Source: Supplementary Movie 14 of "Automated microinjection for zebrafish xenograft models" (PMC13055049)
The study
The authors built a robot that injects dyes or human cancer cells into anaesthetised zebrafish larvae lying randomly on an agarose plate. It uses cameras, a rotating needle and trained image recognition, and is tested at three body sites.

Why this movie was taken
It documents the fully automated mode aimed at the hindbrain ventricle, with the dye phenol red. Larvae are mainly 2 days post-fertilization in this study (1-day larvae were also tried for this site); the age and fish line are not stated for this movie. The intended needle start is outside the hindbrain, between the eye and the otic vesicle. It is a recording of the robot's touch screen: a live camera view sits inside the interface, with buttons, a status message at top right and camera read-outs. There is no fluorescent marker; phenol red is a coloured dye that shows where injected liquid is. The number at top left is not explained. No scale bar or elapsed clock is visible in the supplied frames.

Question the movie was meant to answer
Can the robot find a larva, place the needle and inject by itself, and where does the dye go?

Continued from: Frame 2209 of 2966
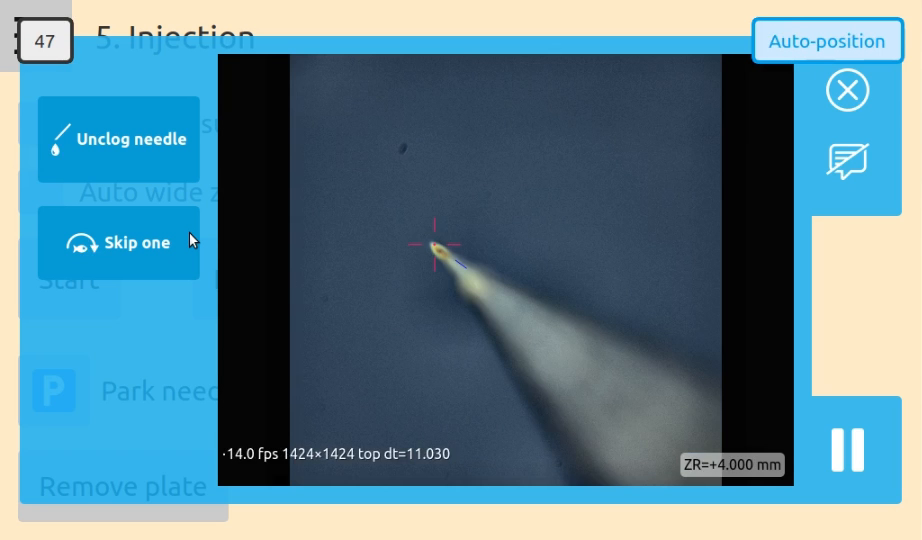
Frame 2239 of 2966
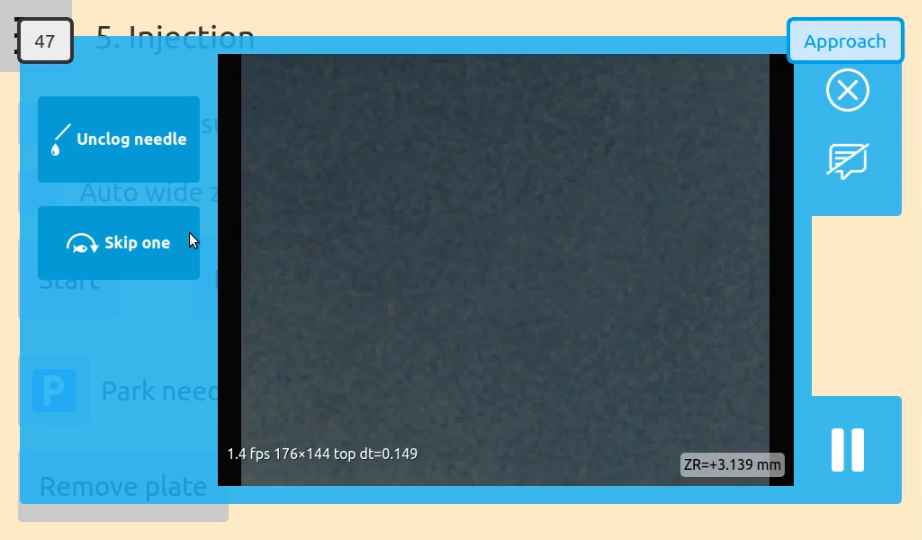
The fourth larva's biology cannot be read over this interval, because its head is not yet in view while the robot begins descending toward it. The needle view stays essentially the same as the height reading goes from 4.000 to 3.921 mm and the status changes to "Approach". Phenol red still appears confined to the tip, but these look like held or near-identical images, so they add little evidence against slow leakage.

At 3.139 mm the view is featureless, with none of the edges or mottling that skin, neuroepithelium or otic vesicle produced in earlier larvae. That is expected here: in the second and third larvae, tissue was recognisable only at about 2.5 to 2.3 mm, so this head probably lies several tenths of a millimetre below the focal plane. The blank view therefore says nothing about the larva's posture, heartbeat or ventricle, and no contact or dye release has been shown.

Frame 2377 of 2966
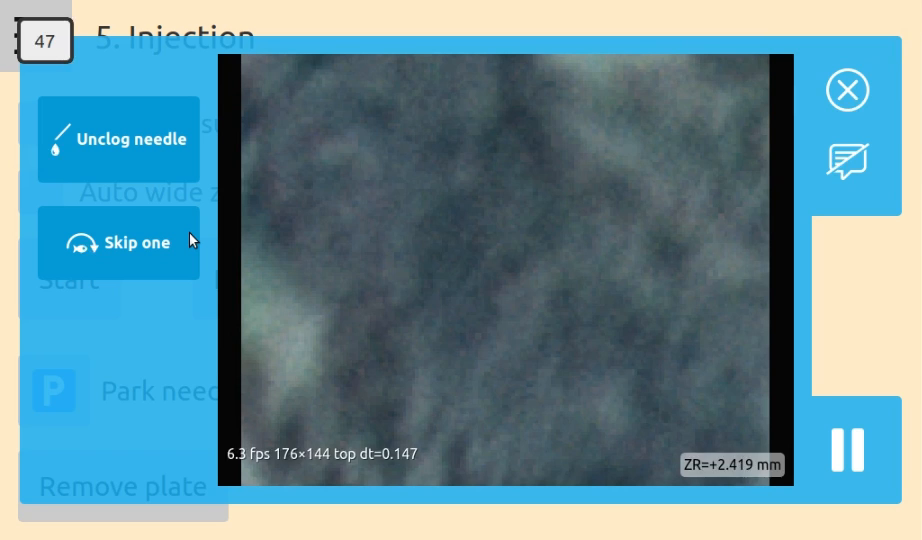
The fourth larva's head has probably come into the searched depth, since its tissue now bends light where the view was blank. This fits the earlier estimate that tissue would appear at about 2.5 to 2.3 mm. A faint glow strengthens as the height reading falls from 2.659 to 2.539 mm, resolves at about 2.51 to 2.48 mm into a sharp ring with a second, fainter ring some distance away, then gives way to broad patches amid fine mottling at 2.419 mm.

As in the third larva, the rings are small within a narrow field and pass through ring and glow as the focus moves, so they are probably otoliths, this time two of them; droplets in the wet film remain possible. Because each small step in height changes the pattern, focus explains it better than swelling or dye entry. The mottling is probably skin or the neuroepithelium beneath, but the exact region is uncertain.

The pattern is unchanged between the last views at 2.419 mm, with no evident flinch, although the image may be held. No needle, dent or phenol red pool is recognisable, so contact and penetration have not been shown.

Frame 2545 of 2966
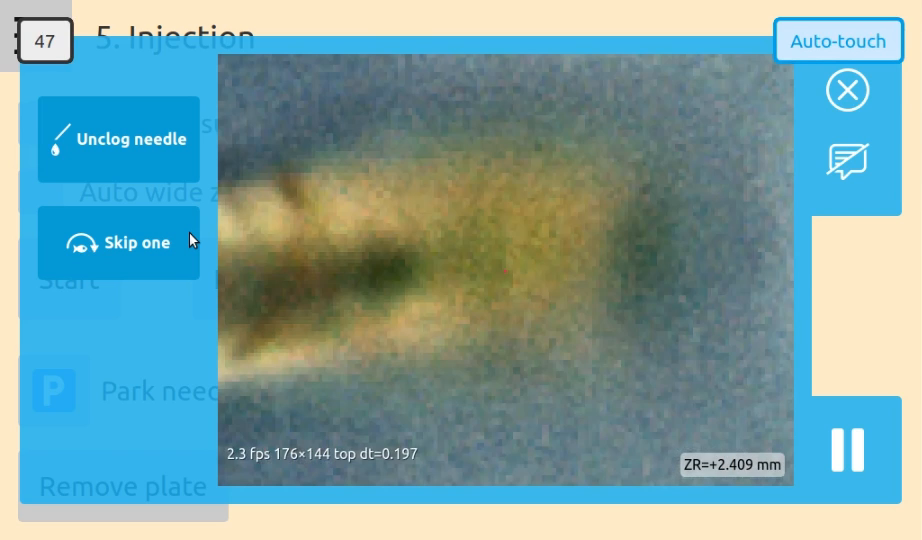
The fourth larva presents its hindbrain in side view, with the ventricle apparently still free of dye. Long, dark curved lines between the ear and the back of the head probably mark the neuroepithelial wall beside the cavity, and no dense phenol red pool lies there.

The target begins on the otic vesicle, which supports reading the two rings as otoliths. It then sits in the tissue between eye and ear, near folds that are probably the midbrain-hindbrain boundary. Head and surrounding particles shift together without bending, so the larva was repositioned and did not swim.

The eye is dark under both transmitted and surface light, so its retinal pigment epithelium is probably more heavily melanised than in the second larva. Age, lighting or fish line could explain the difference.

"Auto-touch" then begins, and the needle tip appears at 2.409 mm, probably loaded with phenol red. No tissue is recognisable behind it, so contact and dye release are not shown.

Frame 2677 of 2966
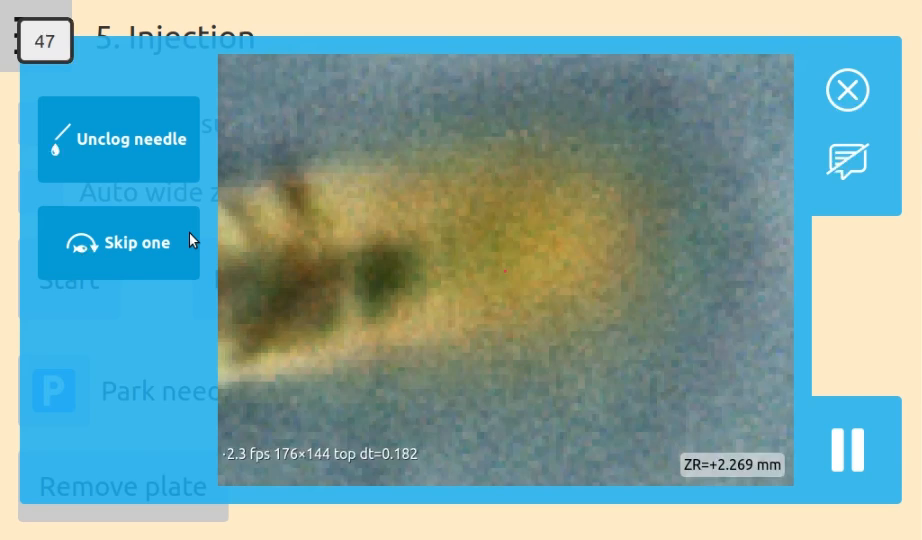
The fourth larva's head is probably very close to the needle, but contact with the skin over its hindbrain is not yet shown. The tip descends in small steps from 2.409 to 2.269 mm, and the view ahead of it stays even, with no mottling, otic vesicle, fold or dent.

In the second and third larvae, the robot moved to its "hindbrain" stage 0.13 and 0.19 mm below the height at which this descent began. The same range here would put the skin at about 2.29 to 2.23 mm, so the tip may be at or just above the wet film, depending on this head's tilt. The abrupt broadening of the tip that accompanied the stage change in those larvae has not yet happened.

The dark shade ahead of the tip fades, mostly by 2.339 mm, and the tinted end becomes rounder and softer. Gradual defocus could cause this. Leaking phenol red is less likely, since no separate plume spreads away from the glass. With the head unrecognisable, neither a flinch nor the state of the ventricle can be judged.

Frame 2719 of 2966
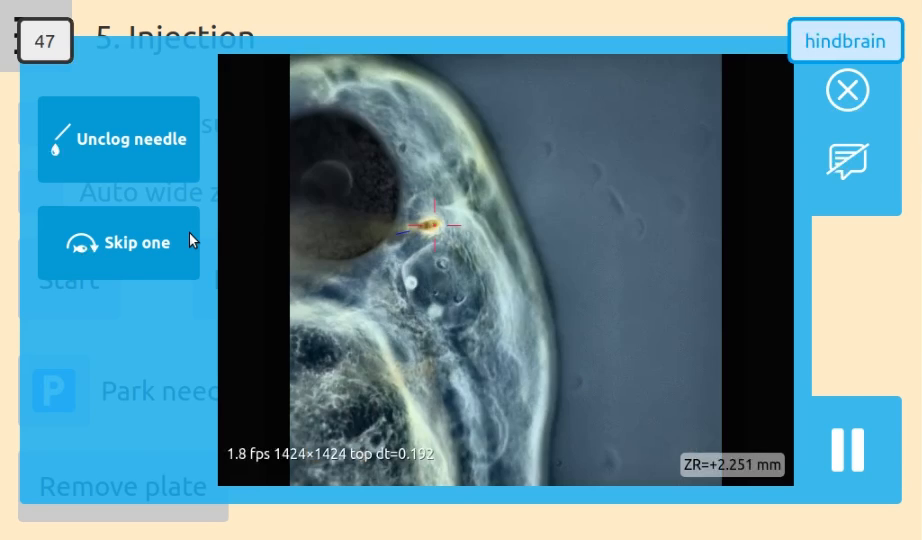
The needle has probably reached the skin over the side of the fourth larva's hindbrain, with the ventricle still closed to it. The robot moves to its "hindbrain" stage at 2.259 mm, about 0.16 mm below the start of the descent, between the two earlier larvae. At that same step the tip's tinted outline broadens abruptly by about a third and then stays constant, as in the second larva, so the wet film over the skin has probably met the glass. The wider view at 2.251 mm then shows the tip sharp between eye and otic vesicle, while the shaft blurs over the eye. Phenol red remains within the glass, with no plume or ventricular pool, so the broader outline was not leakage.

Pale tissue surrounds the tip, but no clear ring of converging folds shows that skin or neuroepithelium is yielding yet. Inside the otic vesicle, two bright otoliths lie with small ring-like outlines, either the far ear's otoliths or epithelial projections that, in other work, build the semicircular canals from about two days [PMC9458858]. The head keeps its posture despite probable contact, consistent with anaesthesia, although a brief twitch could be missed.

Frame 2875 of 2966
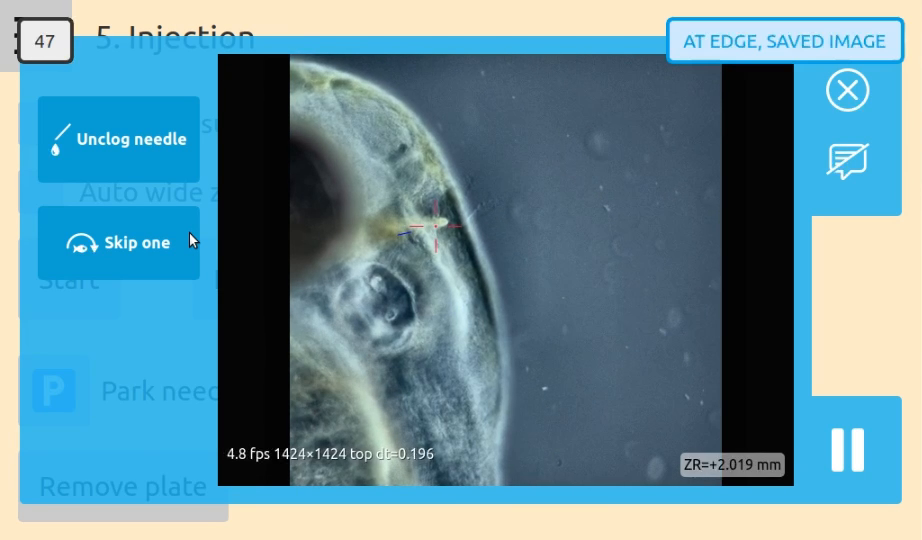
The needle has probably crossed the fourth larva's side brain wall and reached the edge of its hindbrain ventricle, but no phenol red has been released to confirm it. As the height reading falls from 2.251 to 2.073 mm, the tip moves toward the back of the head. By 2.024 mm it has passed a pale band, probably neuroepithelium, into a darker wedge beneath the skin that is probably the fluid-filled cavity. At 2.019 mm the status becomes "AT EDGE, SAVED IMAGE", the robot's sign that the ventricle's edge is reached. The near eye blurs as the focus deepens, so the tip is moving inward as well as across the head.

This is 0.24 mm below the start of the "hindbrain" stage, against 0.12 mm in the two earlier larvae. The needle went straight down the same 0.12 mm, then needed further inward steps, so the cavity probably lay farther along its path in this head. The tip has turned pale, perhaps from refraction or brain fluid drawn in. The wedge stays free of dye, and no flinch is evident.

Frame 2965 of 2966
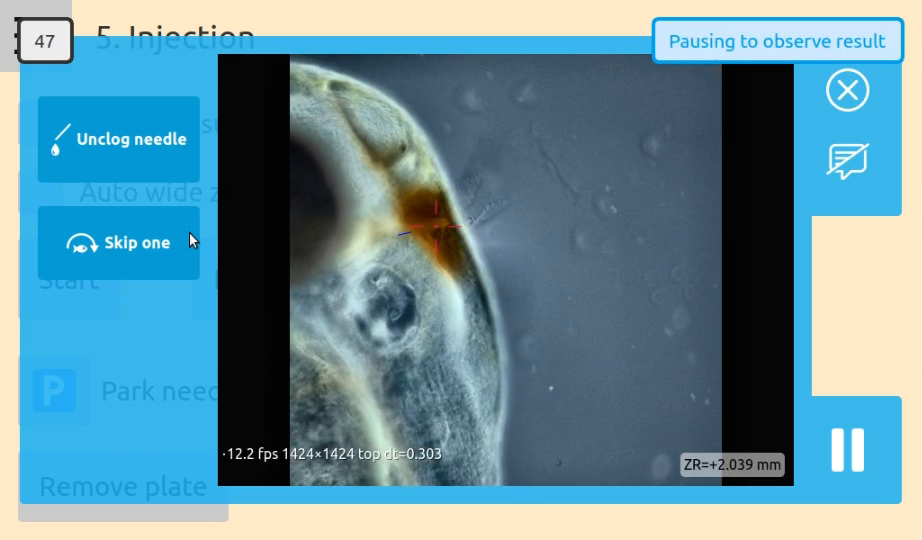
The fourth larva's hindbrain ventricle is now filled with phenol red, confirming that the needle opened into the cavity. The tip first goes on to 1.973 mm, then eases back to 2.039 mm. This 0.066 mm retreat repeats the two earlier larvae's almost exactly, so it is a programmed step and not a response of the tissue, though it may still relieve dragged skin and neuroepithelium. No dye appears during it. A dense pool is then present in the next view, occupying the wedge beneath the skin and tapering beside the ear, with thin branches running forward, probably through the boundary constriction into the midbrain ventricle. About nine tenths of the pool's final area is there within roughly 0.2 s, and the rest spreads slightly tailward over about the next second. So abrupt a change points to pressure-driven flow, not diffusion.

The pool then stops growing, the otic vesicle remains clear and the head does not visibly swell, so the ventricular walls probably hold the liquid briefly. All four larvae show this pattern, supporting the automated route. The needle probably remains inside, leaving this puncture's leakage, later dye clearance and survival untested.

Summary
The zebrafish brain ventricles are connected, fluid-filled cavities enclosed by neuroepithelium, so liquid delivered into the hindbrain ventricle can spread while remaining within its walls. A first larva already holds phenol red at frame 1. The robot then treats three more passive larvae lying on their sides, taking about 40 s per larva as judged from the camera's own interval readout. In each it searches for the tissue's height, targets the side of the head between eye and otic vesicle, and brings the needle to the skin: second larva by frame 821, third by 1741, fourth by 2681. At each of these moments the tip's outline broadens abruptly, probably as the wet film meets the glass. Folds converging on the tip in the second and third larvae suggest that skin and brain wall dent before yielding. The robot reports the ventricle's edge, pushes about 0.046 mm deeper, withdraws about 0.066 mm, and dye appears at frames 1006, by 1916, and 2941. In the fourth larva about nine tenths of the pool's final area appears within about 0.2 s, which fits pressure-driven flow. Each hindbrain pool is accompanied by dye farther forward, probably in the midbrain ventricle.

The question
The movie answers the question clearly for delivery and partly for the dye's fate. The robot finds, targets and injects three larvae in sequence without visible operator action; the first larva's injection is not shown. The number at top left rises by one after the second and third larvae's injections, so it probably counts injected larvae. The search and targeting are seen around frames 151-709, 1111-1579 and 2121-2545. Dye enters the hindbrain ventricle, with some farther forward, as frames 1, 1006, 1916 and 2965 show. The otic vesicle stays clear in the second to fourth larvae. The third larva's pool has feathered edges, so a little dye may lie in or along its wall. The second and third larvae are seen again after injection (frames 1061 and 1971) with unchanged posture, but too small to show dye. Brief observation leaves leakage, clearance and survival untested, and four larvae from one recording cannot give a success rate.

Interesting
First, forward dye recurs in all four larvae. In other work, cerebrospinal fluid moves mainly from the forward ventricles into the hindbrain, with little return, and the connecting canal narrows from about 1,160 to 720 square micrometres between one and two days [PMC4915066]. Forward dye therefore probably reflects injection pressure overcoming the usual direction, so small volumes may not stay in the hindbrain. In the second and third larvae the forward dye fills a cavity already outlined before injection, which makes the midbrain ventricle likely. Graded volumes of fluorescent dextran, then labelled tumour cells, imaged rapidly in 3D would test whether cells also pass.

Second, the final push and retreat are the same to within 0.001 mm in all three larvae, so they are programmed. What does vary is the distance needed to reach the reported edge: 0.12 mm in the second and third larvae but 0.24 mm in the fourth. The edge detection, and not a fixed depth, probably adapts the injection to each head. Comparing fixed-depth with edge-detected injections, with labelled membranes, would test this.

Third, the second larva has a translucent eye and a simple ear with two otoliths, whereas the fourth has a dark eye and a more elaborate ear. They may differ in developmental stage, with moderate confidence; fish line, focus and lighting could contribute. Staged siblings injected identically would show whether age alters dye spread or retention.

